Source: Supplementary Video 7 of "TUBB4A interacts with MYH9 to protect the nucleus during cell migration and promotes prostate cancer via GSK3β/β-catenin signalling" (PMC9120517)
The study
The authors remove TUBB4A from human prostate cancer cell lines with CRISPR/Cas9 and test growth, migration, DNA damage and signalling in culture, and tumours in mice.

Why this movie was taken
It is one of three films of an automated 2D scratch migration assay in DU145 cells: scramble control (Video 5), knockout line KO1 (Video 6) and KO2 (Video 7, this one). A strip of a cell layer is cleared and the gap is filmed by automated live-cell imaging (Lionheart FX), in a 6-well plate at 37 °C under 5% CO2. Single grey-scale panel; no fluorescent marker is mentioned. The yellow line is not explained in the text; it appears to be the imaging software's outline of the cell-covered area. The printed clock runs from 0:00 to 24:00 (hours), with about 25 distinct frames, so probably about one per hour. Scale bar 1000 µm.

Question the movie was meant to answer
How do the edges of the cell layer and the width of the gap behave over 24 h in cells lacking TUBB4A, for comparison with the control film?

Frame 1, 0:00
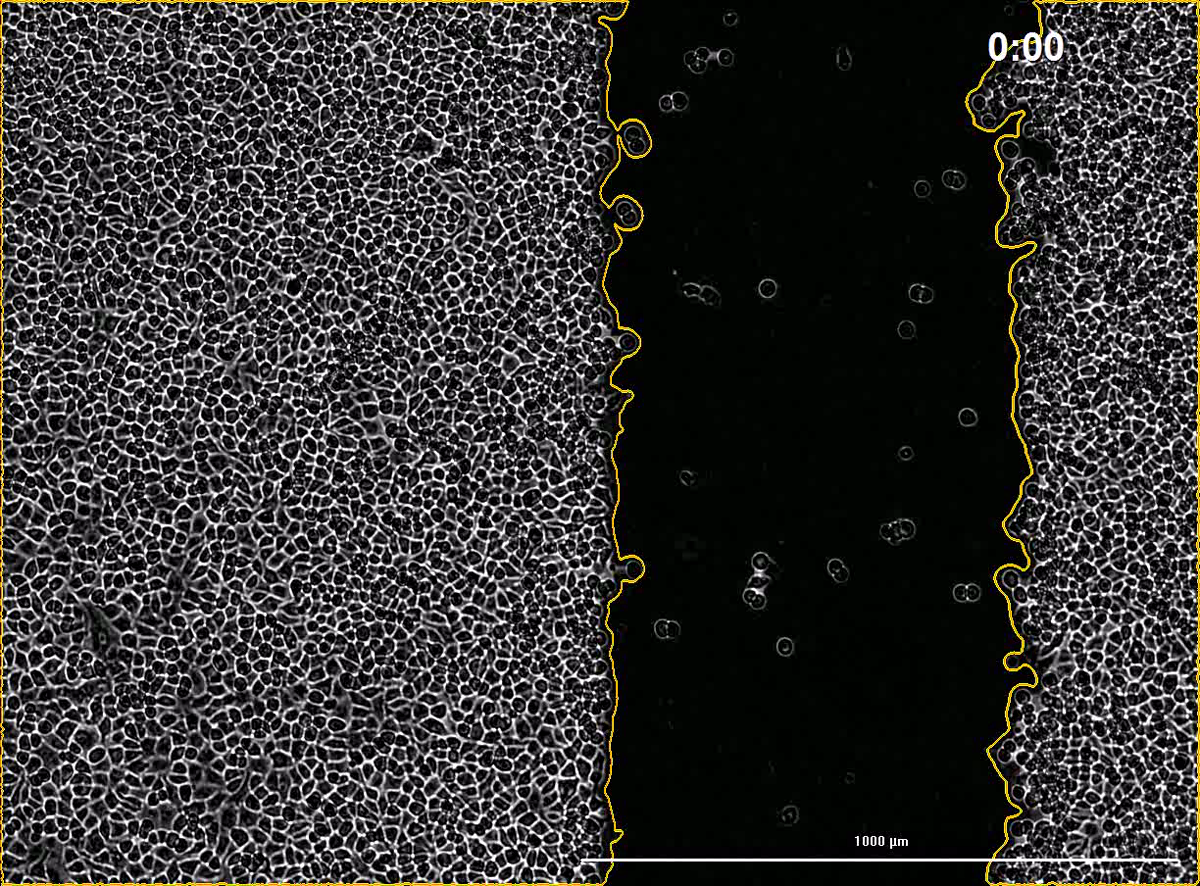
DU145 cells, a human prostate cancer line of epithelial origin, have grown here into a crowded sheet, and clearing a strip has given the cells along two margins a free side. In scratched sheets generally, such cells lose contact on one side, polarise toward the space, push out actin-driven lamellipodia, grip the substrate through integrins and pull followers along by cell-cell junctions. Microtubules help by keeping front and rear distinct, delivering membrane and adhesion components, and turning over focal adhesions. These KO2 cells lack TUBB4A, one of several beta-tubulin isotypes, so other isotypes presumably still build their microtubules; the assay asks whether the edges can still advance. Division can also help fill a gap over 24 h, so closure is not purely migration.

At 0:00 the system is freshly wounded and not yet visibly migrating. The gap is roughly 650–700 µm wide, many cell diameters, and the border cells show no broad protrusions into it. The left margin is fairly straight; the right is more ragged, with rounded, bunched cells probably disturbed by the scraping. The round single cells and pairs in the gap are probably dislodged or left behind; whether they are alive or attached cannot be told yet. The software leaves most of them outside its outline.

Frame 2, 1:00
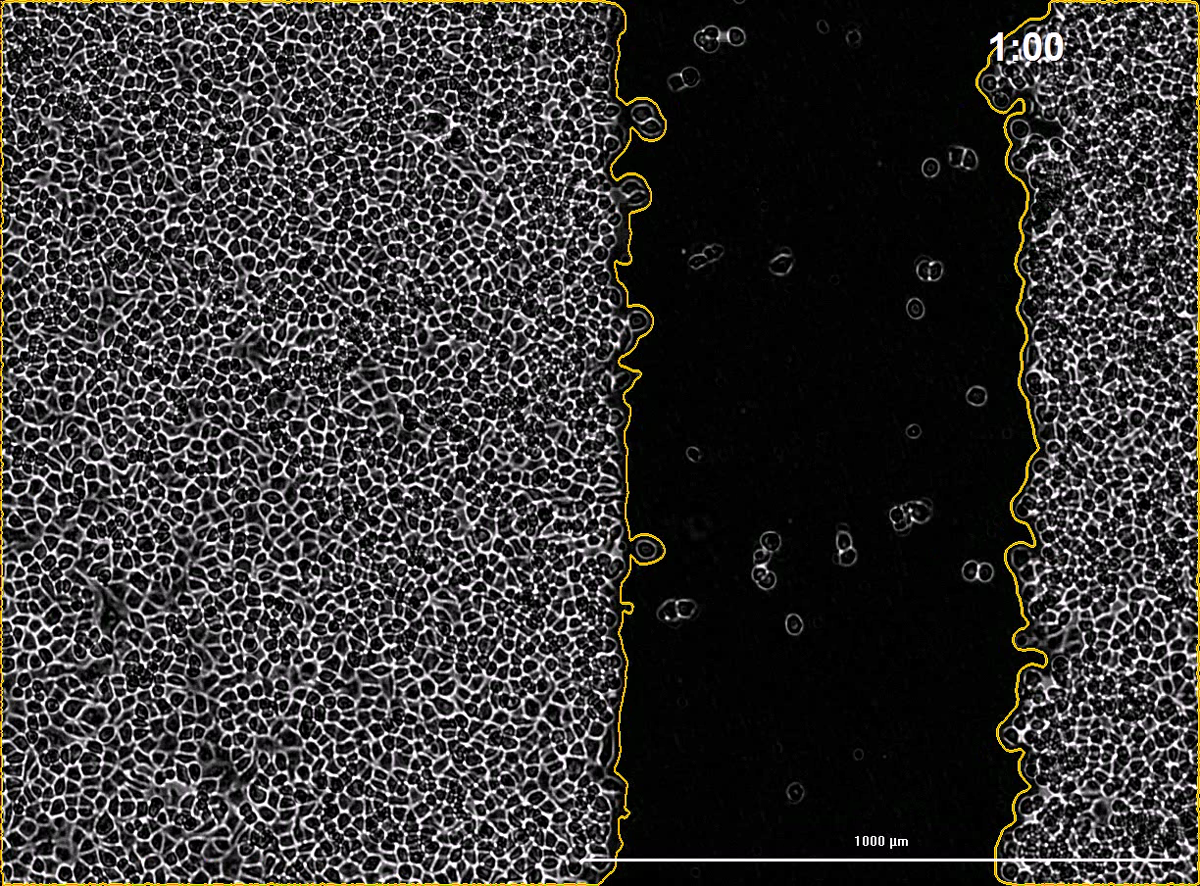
The KO2 sheet is still in the lag before migration: in this first hour the border cells respond only locally, and neither margin clearly advances. Both margins and the isolated cells shift together, so this is the field moving, not the cells; allowing for it, the gap stays about 650 µm wide. Any gain on the left is a few micrometres, less than a cell diameter. Such a lag is common in scratched epithelia, while cells repolarise and build new adhesions. Over the same hour the scramble control's gap narrows by about 25 µm, so KO2 may start more slowly, although one film of each cannot settle that.

The stray cells now look more informative. Most keep their places relative to one another, so they are probably attached rather than floating. One round single cell has become angular, a pair has flattened against a straight shared border, and another pair has swivelled. Those at least are probably alive and beginning to spread, which suggests that cells lacking TUBB4A can still remodel their shape and adhesions.

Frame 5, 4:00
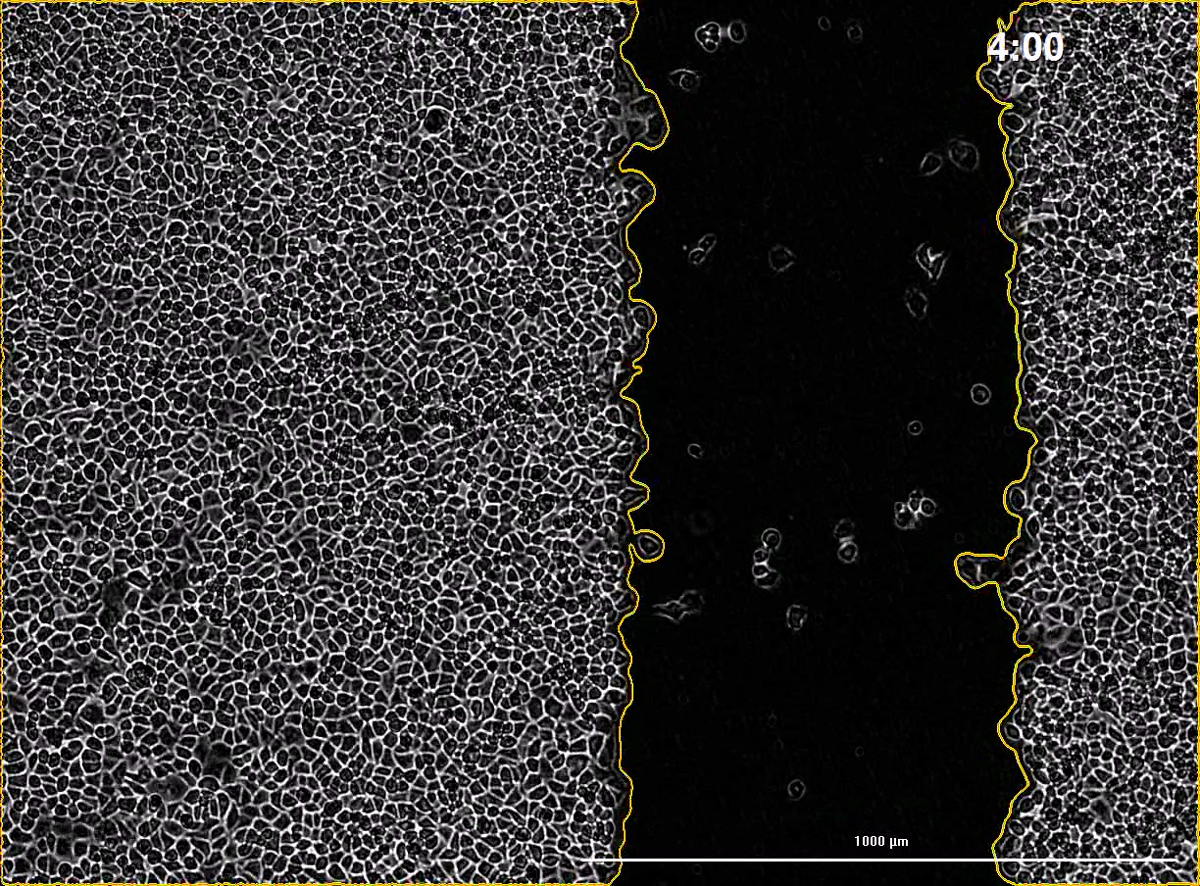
The KO2 sheet is leaving its lag and starting to move, but slowly and unevenly. Left border cells have turned a fairly straight margin into a row of shallow lobes, mostly gaining about a cell diameter or less. On the right, gains are patchy. Through its middle the gap is still roughly 620 µm wide. Near the upper left margin, a rounded pair at the border has flattened and cells have filled in behind it, as expected if border cells spread first and crowded followers then move into the freed space. Lamellipodia cannot be resolved at this magnification.

Many stray cells have flattened into angular or elongated shapes, strengthening the case that they are alive and attached; others stay round. They spread without closing much distance, so adhesion and spreading work without TUBB4A, presumably using other beta-tubulins. One pair beside the right margin spread and became joined to it by 3:00, so that outward jump in the outline is a merger rather than sheet advance. Over these first four hours the gap loses about 30-35 µm, against about 110 µm in the scramble control film, so the sheet is already lagging behind its comparison.

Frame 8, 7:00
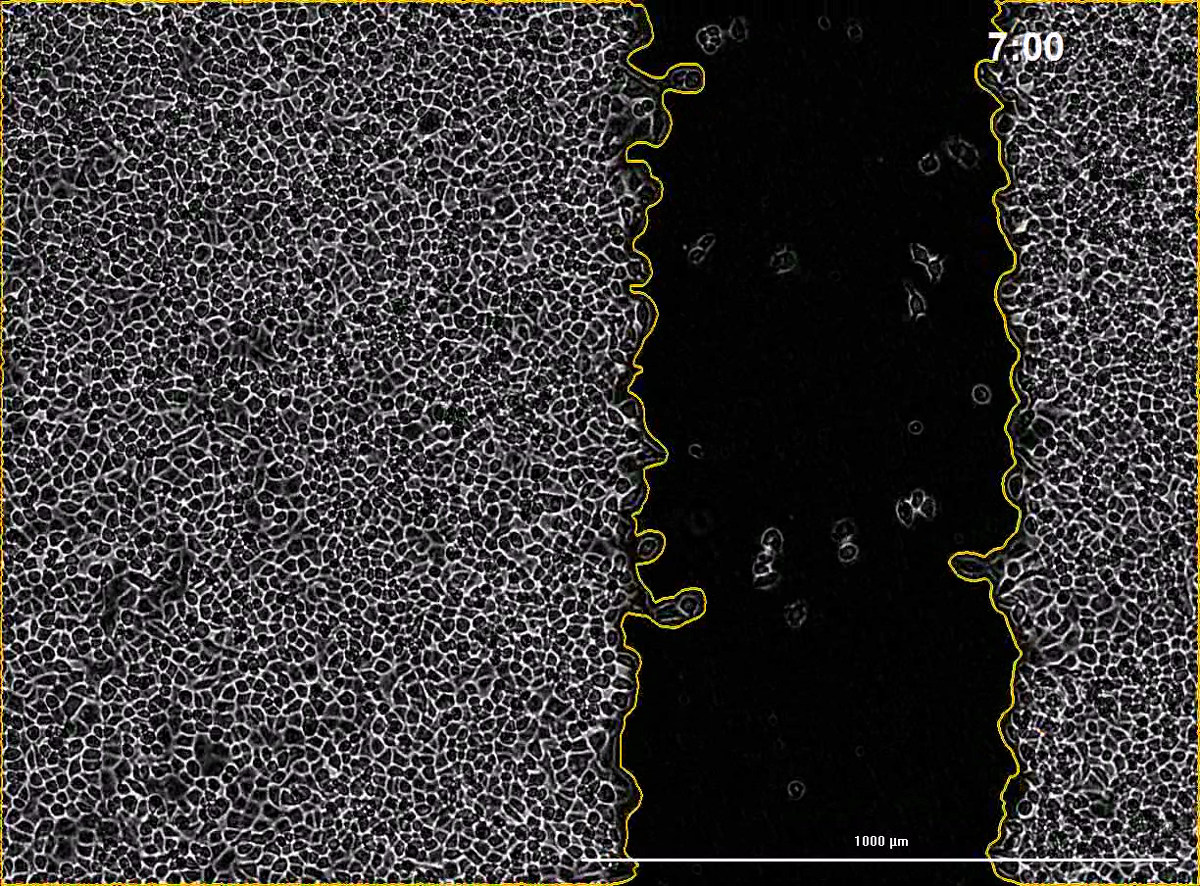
The KO2 sheet keeps advancing by slow crawling of its border cells, without a collective surge: through its middle the gap narrows to about 595-600 µm, only some 20-25 µm in three hours. On the left, one border cell has drawn out into a pointed process by 7:00, suggesting local front-rear polarity. The pair merged into the right margin now forms a slimmer, more tapered tongue, and cells behind it look larger and stretched, consistent with followers spreading or being pulled, though its tip gains little.

Cells of this sheet also divide: in the flattened group at the upper left margin, one cell rounds up by 6:00 and is a tight pair of small cells by 7:00. Mitosis therefore proceeds in at least this cell without TUBB4A, and it adds cells near the edge without moving the edge much.

The longest left projections at 7:00 are mergers. Beside the lower pair a border lobe grows from 5:00 to 6:00, then joins it; the outline also takes in an upper pair, which has barely moved. Contact probably lets cadherin junctions form, but neither jump measures sheet speed. Other strays change shape yet stay put, so attachment and spreading still outpace net travel. The small round ones remain unspread, perhaps dead or poorly attached.

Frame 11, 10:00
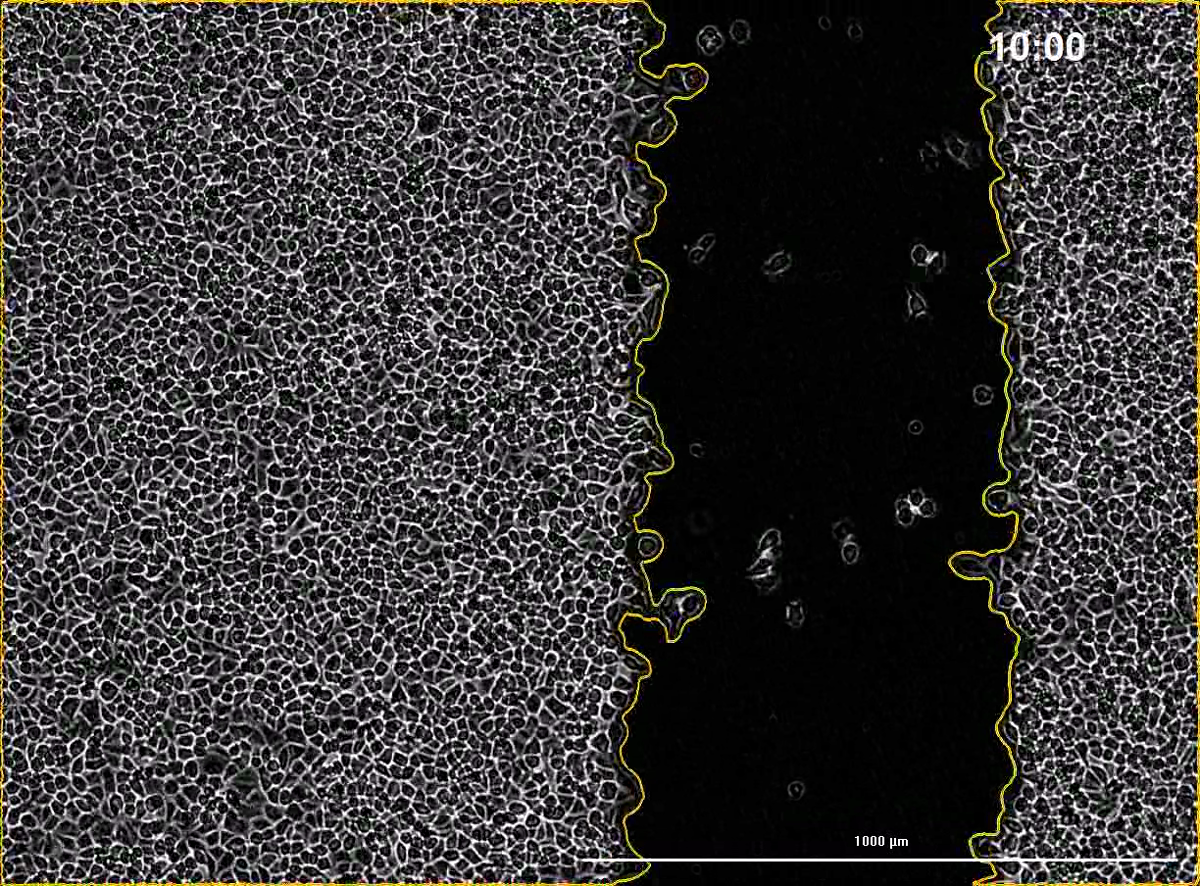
The KO2 sheet still advances slowly through individual border cells, with no sign of speeding up: through its middle the gap narrows to about 570-585 µm, some 20-25 µm in three hours, while the scramble control's gap loses about 50 µm over the same interval. The left lobes extend modestly, and the pointed process broadens at its tip while gaining a few micrometres. On the right, a border cell swells out above the tongue, whose own tip has stalled. Protrusion therefore seems intact while net advance is small; perhaps cells do not hold polarity long, or neighbours hold them back.

The lower left pair, now attached to the sheet, sends out a side process along the margin, so it is active but not facing into the gap. The upper pair's join is insecure: the outline drops it at 8:00 and includes it again from 9:00. The single stray beside the upper right pair, already angular in the first hours, was compact at 7:00 and has flattened again, so spreading in these cells is reversible.

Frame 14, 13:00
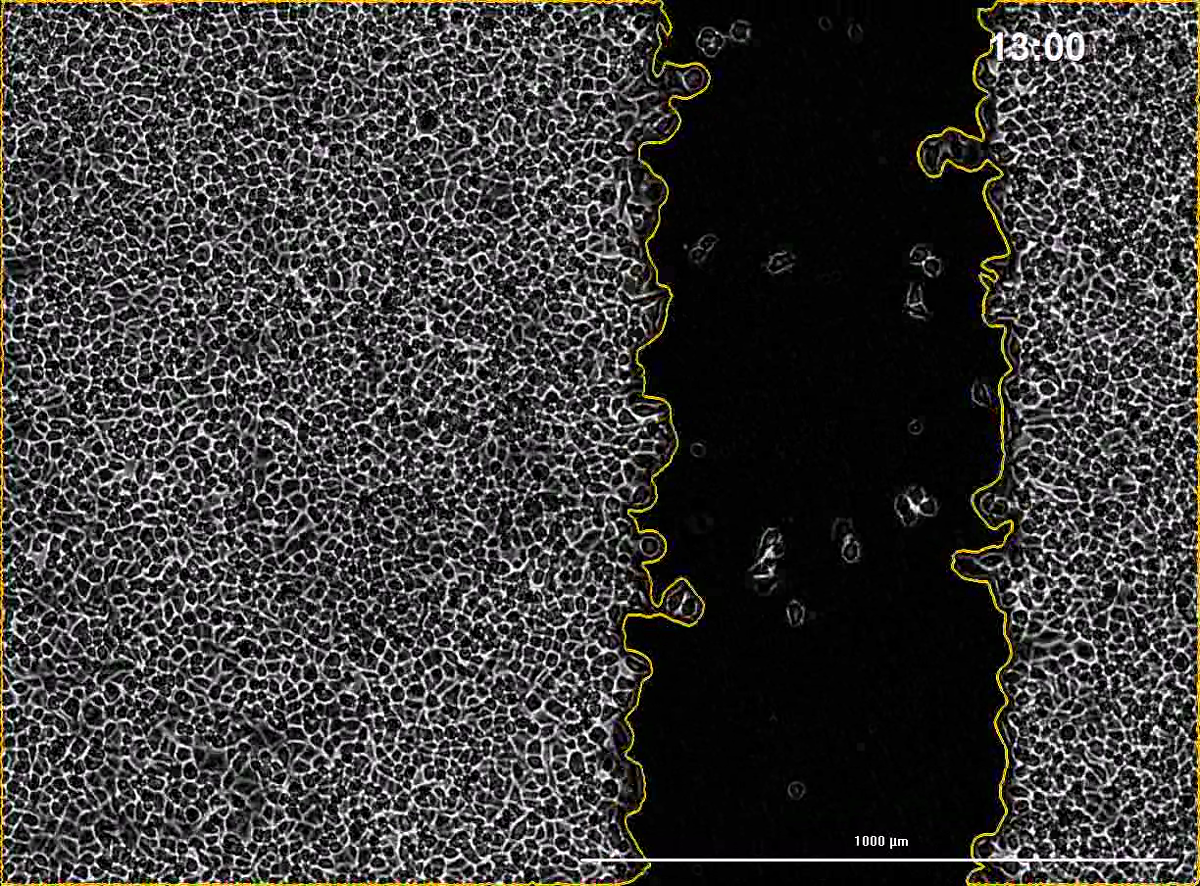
The KO2 border cells keep protruding, but much of that activity is not kept as forward travel: through its middle the gap narrows only to about 550-570 µm. Midway along the left margin, one cell stretches into a finger pointing into the gap by 12:00, then shortens by 13:00 as neighbouring cells broaden the lobe around it. The lower left pair likewise withdraws its side process and becomes compact, while the right-hand tongue stays stalled. Starting a protrusion therefore works without TUBB4A; holding it may be the weak step, perhaps through adhesion turnover or unstable polarity, though control cells may also retract.

A stray cell right of centre probably divides. It is a single angular cell at 10:00, compact with two outlines inside it at 11:00, and two cells sharing a straight border from 12:00, re-spreading by 13:00.

The largest outline jump, on the upper right, is another merger: stray cells already spread there become bridged to the sheet by 11:00 and remain so, with little travel. Lower down, a round stray beside the right margin turns angular, while a round cell on the left margin still has not spread.

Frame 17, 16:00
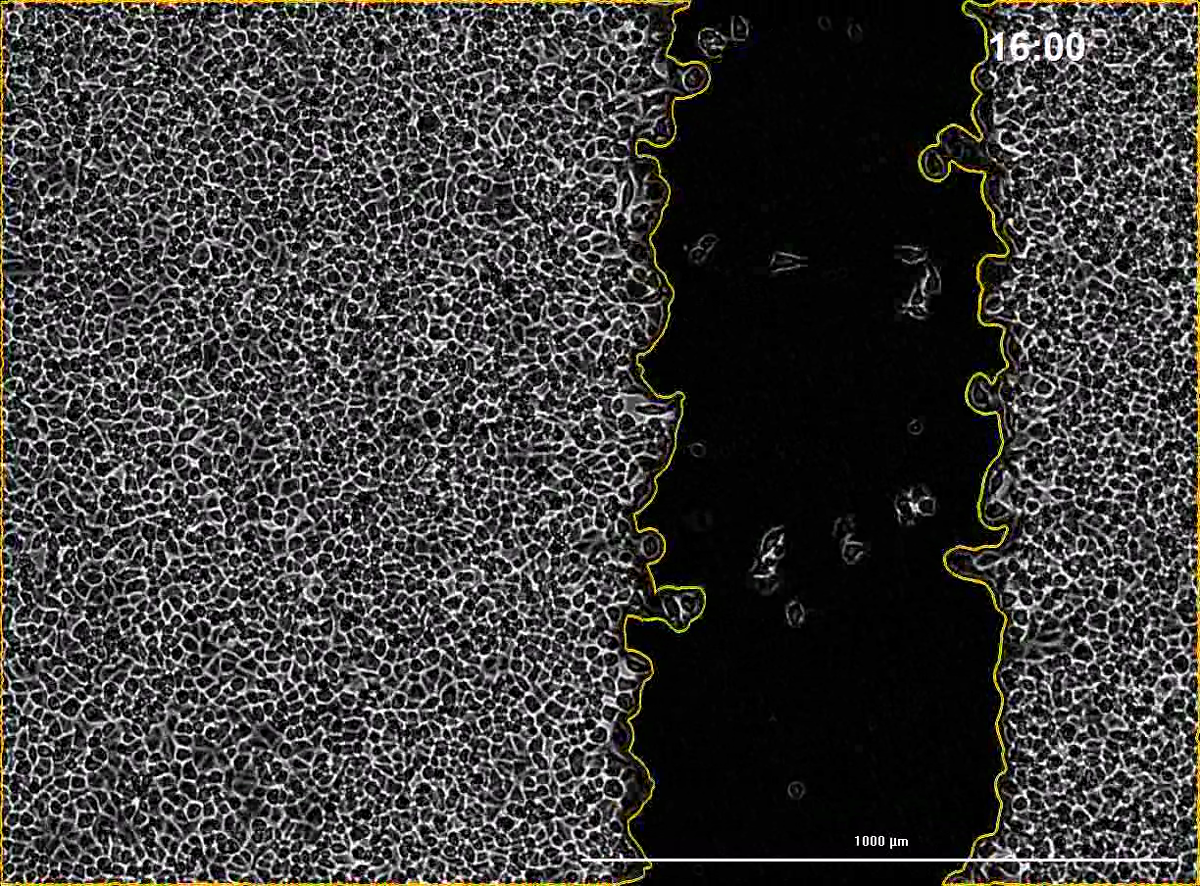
The KO2 sheet is slowing: it gains ground only locally, with the gap about 545-560 µm wide through its middle, less than 10 µm narrower than at 13:00. Midway along the left margin, border cells lengthen toward the gap and the lobe grows a pointed upper corner by 16:00, so some still orient forward after the earlier finger shortened. The right-hand tongue tapers and gains about 10 µm, a weak recovery from its stall. On the upper right, the outermost bridged cell rounds up by 15:00 and stays there; it may be losing its spread shape or preparing to divide, but no division is seen.

In the stray group right of centre, the lower of the two upper cells stretches down toward the two cells that appeared at 12:00 and touches them by 16:00, so stray cells can reposition over a short distance. The newly included stray beside the right margin has mainly spread. The lower left pair's join is insecure: the outline excludes it at 14:00, and it stands compact and apart, before including it again.

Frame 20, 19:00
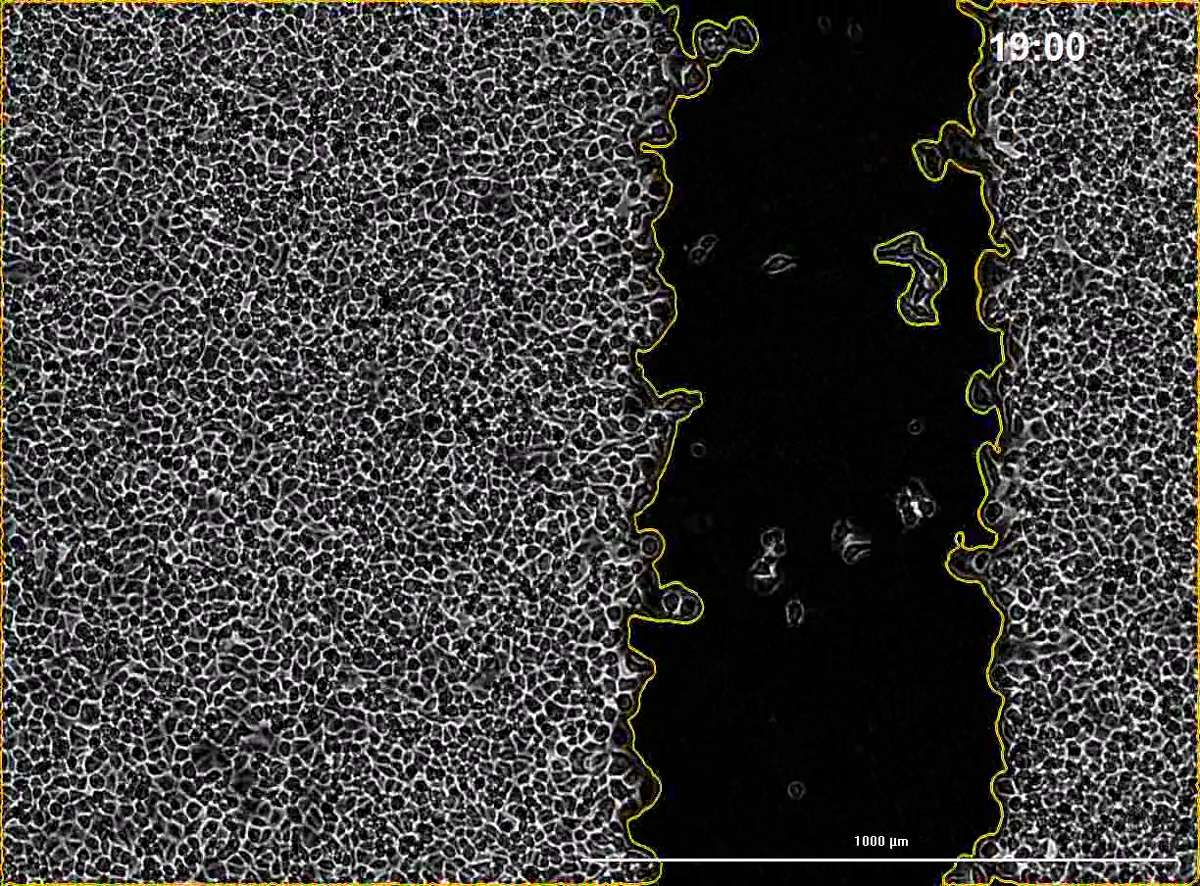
The KO2 sheet barely closes, its gap about 535-550 µm wide through the middle, some 10 µm less than at 16:00, but one site now holds its direction. Midway along the left margin, the pointed corner lengthens steadily from 16:00 to 19:00, gaining about 30 µm as elongated cells fill it. This weakens my idea that holding protrusions is the weak step: some cells lacking TUBB4A stay polarised for hours, and perhaps too few do so to pull the sheet. The right-hand tongue does the reverse, becoming blunter and raising a thin side process along the margin while its tip stalls.

On the upper right, the rounded cell spreads again by 17:00 with no visible division, so its rounding was probably temporary loss of spreading. The stray group right of centre stays joined, and its upper cell extends toward open space. Its new outline, like the upper left strays' inclusion with the sheet, adds covered area without sheet advance.

